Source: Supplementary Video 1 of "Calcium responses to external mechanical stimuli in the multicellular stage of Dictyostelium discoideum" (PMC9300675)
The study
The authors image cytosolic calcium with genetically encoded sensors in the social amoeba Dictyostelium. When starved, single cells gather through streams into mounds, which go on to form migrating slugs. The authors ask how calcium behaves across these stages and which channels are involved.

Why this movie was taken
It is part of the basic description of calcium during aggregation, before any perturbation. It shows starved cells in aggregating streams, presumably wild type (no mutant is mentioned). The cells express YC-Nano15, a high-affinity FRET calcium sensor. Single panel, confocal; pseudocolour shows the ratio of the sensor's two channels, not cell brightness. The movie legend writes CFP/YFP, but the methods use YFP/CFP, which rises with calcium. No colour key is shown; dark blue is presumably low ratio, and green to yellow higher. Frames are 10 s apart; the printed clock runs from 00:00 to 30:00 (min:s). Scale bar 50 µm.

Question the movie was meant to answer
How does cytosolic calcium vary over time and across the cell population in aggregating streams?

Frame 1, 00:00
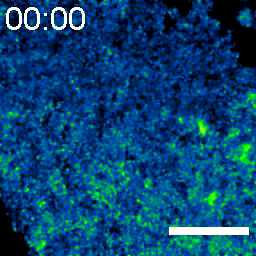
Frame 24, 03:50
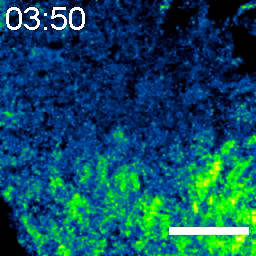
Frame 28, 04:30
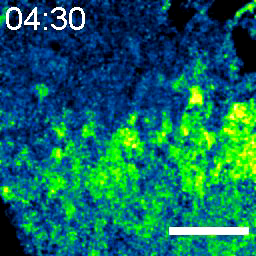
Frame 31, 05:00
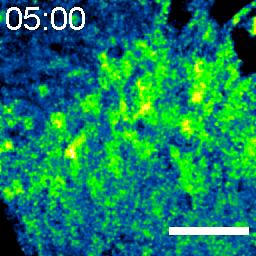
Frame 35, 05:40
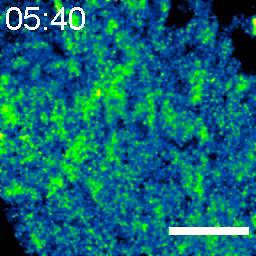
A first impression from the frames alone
Strong and weak calcium waves alternate, and the strong ones follow the SHORT rest. Seen: ten waves enter from one side. Onsets noted at that edge are just after 00:00, then near 02:50, 07:45, 10:20, 14:10, 17:00, 20:05, 22:50, 26:15 and 28:40. Even waves 2, 4, 6 and 8 come about 2.5-2.8 min after their predecessor, start patchy and slow, then become broad and strong in the middle and flank (05:00, 12:50, 18:50, 24:50). Odd waves come 3-5 min after a strong one and are smoother, briefer and weaker there (01:40, 15:20, 21:20, 27:20). Established: an excitable medium with simple adaptation should give a slower, smaller response after a short rest. Early speed obeys that rule here, but amplitude and duration do the opposite. Inference: either the response depends on the size of the previous one (a period-2 state in adaptation, store filling or phosphodiesterase), or two sources or two unequal arms of a rotating wave beyond the field take turns, each with a period near 6-7 min. The background predicts periodic waves but not a strict two-beat pattern.

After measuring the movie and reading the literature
Broad and narrow calcium waves alternate in stream
In one film of one gathering slime-mould stream, all four complete even-numbered calcium waves lasted longer than all five odd-numbered ones, but the strong waves follow the shorter interval only near the edge where the waves enter.

The evidence is one movie of one stream with nine complete waves, and no other movie analysed repeats it (0 of 4). None of those is another stream with this sensor, so replication is untested. Source, cAMP signal and response to even pacing are not visible, so the cause is inferred.

Starved Dictyostelium cells relay cAMP pulses through aggregating streams, and calcium rises with them. Here the calcium waves come in two kinds that take turns. All four even waves last longer (1.0-1.7 min) than all five odd waves (0.6-0.8 min), in nine of nine sub-fields. They start raggedly and, averaged over the field, travel more slowly (58-63 against 73-86 um/min). The tenth, cut off by the end of the film, rises like an even one. Strength alternates less strictly: every even wave exceeds every odd one in six of nine sub-fields, and near entry wave 3 is as strong as the even waves. The authors' own ratio trace shows alternating widths with nearly equal peaks, and their kymograph shows bright and faint bands; the passages read do not mention it.

The first reader's headline needs narrowing. Strong waves follow the shorter interval at the entry edge, 2.5-2.7 min against 3.1-4.8. Even waves fall behind as they travel, and at the far side the order is reversed in three of four pairs. Measured from the end of the previous response, even waves follow the longer rest in three of four pairs everywhere. The apparent conflict with simple recovery is thus largely a matter of where and how rest is measured.

Simple recovery is still not enough. Wave 3 had the longest rest and stayed brief, and three successive odd waves sped up as their interval shortened, opposite to the dispersion known for cAMP waves. Either the input alternates or the cells remember their last response. Duration alternates already at entry, the odd-to-even delay is nearly fixed over four cycles, and response maps mostly resemble the wave two back. I favour a paired or two-armed source beyond the field at about 45%, and response memory at about 25%. The movie cannot separate them.

The nearest paper opened reports cAMP waves travelling in pairs in streams of a tgrB1/tgrC1 mutant, and multi-armed spirals. What remains new is the broad/narrow alternation of calcium in one presumed wild-type stream: a solidly measured single case of a known kind. Evenly paced cAMP pulses and a wider field would separate source from memory.

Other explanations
(b) Intrinsic period-2 response (alternans-like memory in adaptation, store refilling or phosphodiesterase): about 25%. For: strict duration parity (4 v 5 waves), wave 3 brief after the longest rest, contrast growing in two of three columns. Against: pattern already present at entry; no growth on the left; 0 of 4 other movies; the needed test, even pacing, cannot be run here.
(c) Two independent centres: about 10%. Against: delay held for 4 of 4 cycles, but four cycles are few.
(d) Two cell groups answering alternate waves: about 10%. For: map correlations. Against: 20-um regions almost all respond to both beats with the same parity. Single cells were not tracked.
(e) Chance or display artefact: about 5%. For: nine waves in one movie, noticed post hoc. Against: three read-outs, and the paper's own ratio trace alternates in width.
(f) Focus, drift, bleaching: under 3%. The rest is unassigned.

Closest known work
Nearest: PMC6478855 (opened). cAMP FRET in streams; in tgrB1-/tgrC1- streams bands travel as pairs or triplets separated by longer inactivity, recorded in single cells; one- to five-armed spirals; complex changes at the stream-to-mound transition. Same: grouped waves in streams. What is left as new: strict broad/narrow alternation of calcium waves, in a presumed wild-type stream, in one movie.
PMC10027319 (opened by passages): shorter period gives slower cAMP waves; single- to multi-armed spiral transition. No alternation in passages read.
PMC6345914 (opened by passages): cAMP waves in streams, rotating in mounds. No alternation in passages read.
PMC555953 (opened by passages): cAMP, RegA and calcium. No alternation in passages read.
PMC11829771 (abstract only): altering cAMP frequency reduced a downstream signal's amplitude.
PMC5066986, PMC4897501 (search results only): alternans in cardiac/excitable-medium models.

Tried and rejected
- 'Strong follows short rest' as a rule: holds at the entry strip (5 v 4 intervals), reverses in 3 of 4 pairs at the far side.
- Rest time alone as cause: wave 3 contradicts it; n=8 correlations inconclusive.
- Slower travel after short intervals as the explanation of speed: fits even v odd, but odd waves 3, 5, 7 go the other way.
- Broad waves as pure averaging of asynchronous cells: they stay broad in 5-um ROIs, though scatter contributes and cells were not tracked.
- Alternation in Movie 8: local candidates only, none with perfect parity overall.
- Transit times in a check: discarded, the search window failed for most odd waves.
- The first automatic peak finder found a median of 8 of 9 waves and 0.87 sign flips in high-contrast ROIs, because weak waves fell below threshold.
- Colour scale is monotone, not linear in ratio: my normalised peaks are 2.0-2.2 against about 1.25 published (a check v 16), so amplitude ratios are display units only.
- Missing tests that cannot be run here: second stream with this sensor, even cAMP pacing, wider field, cAMP reporter, raw channels.

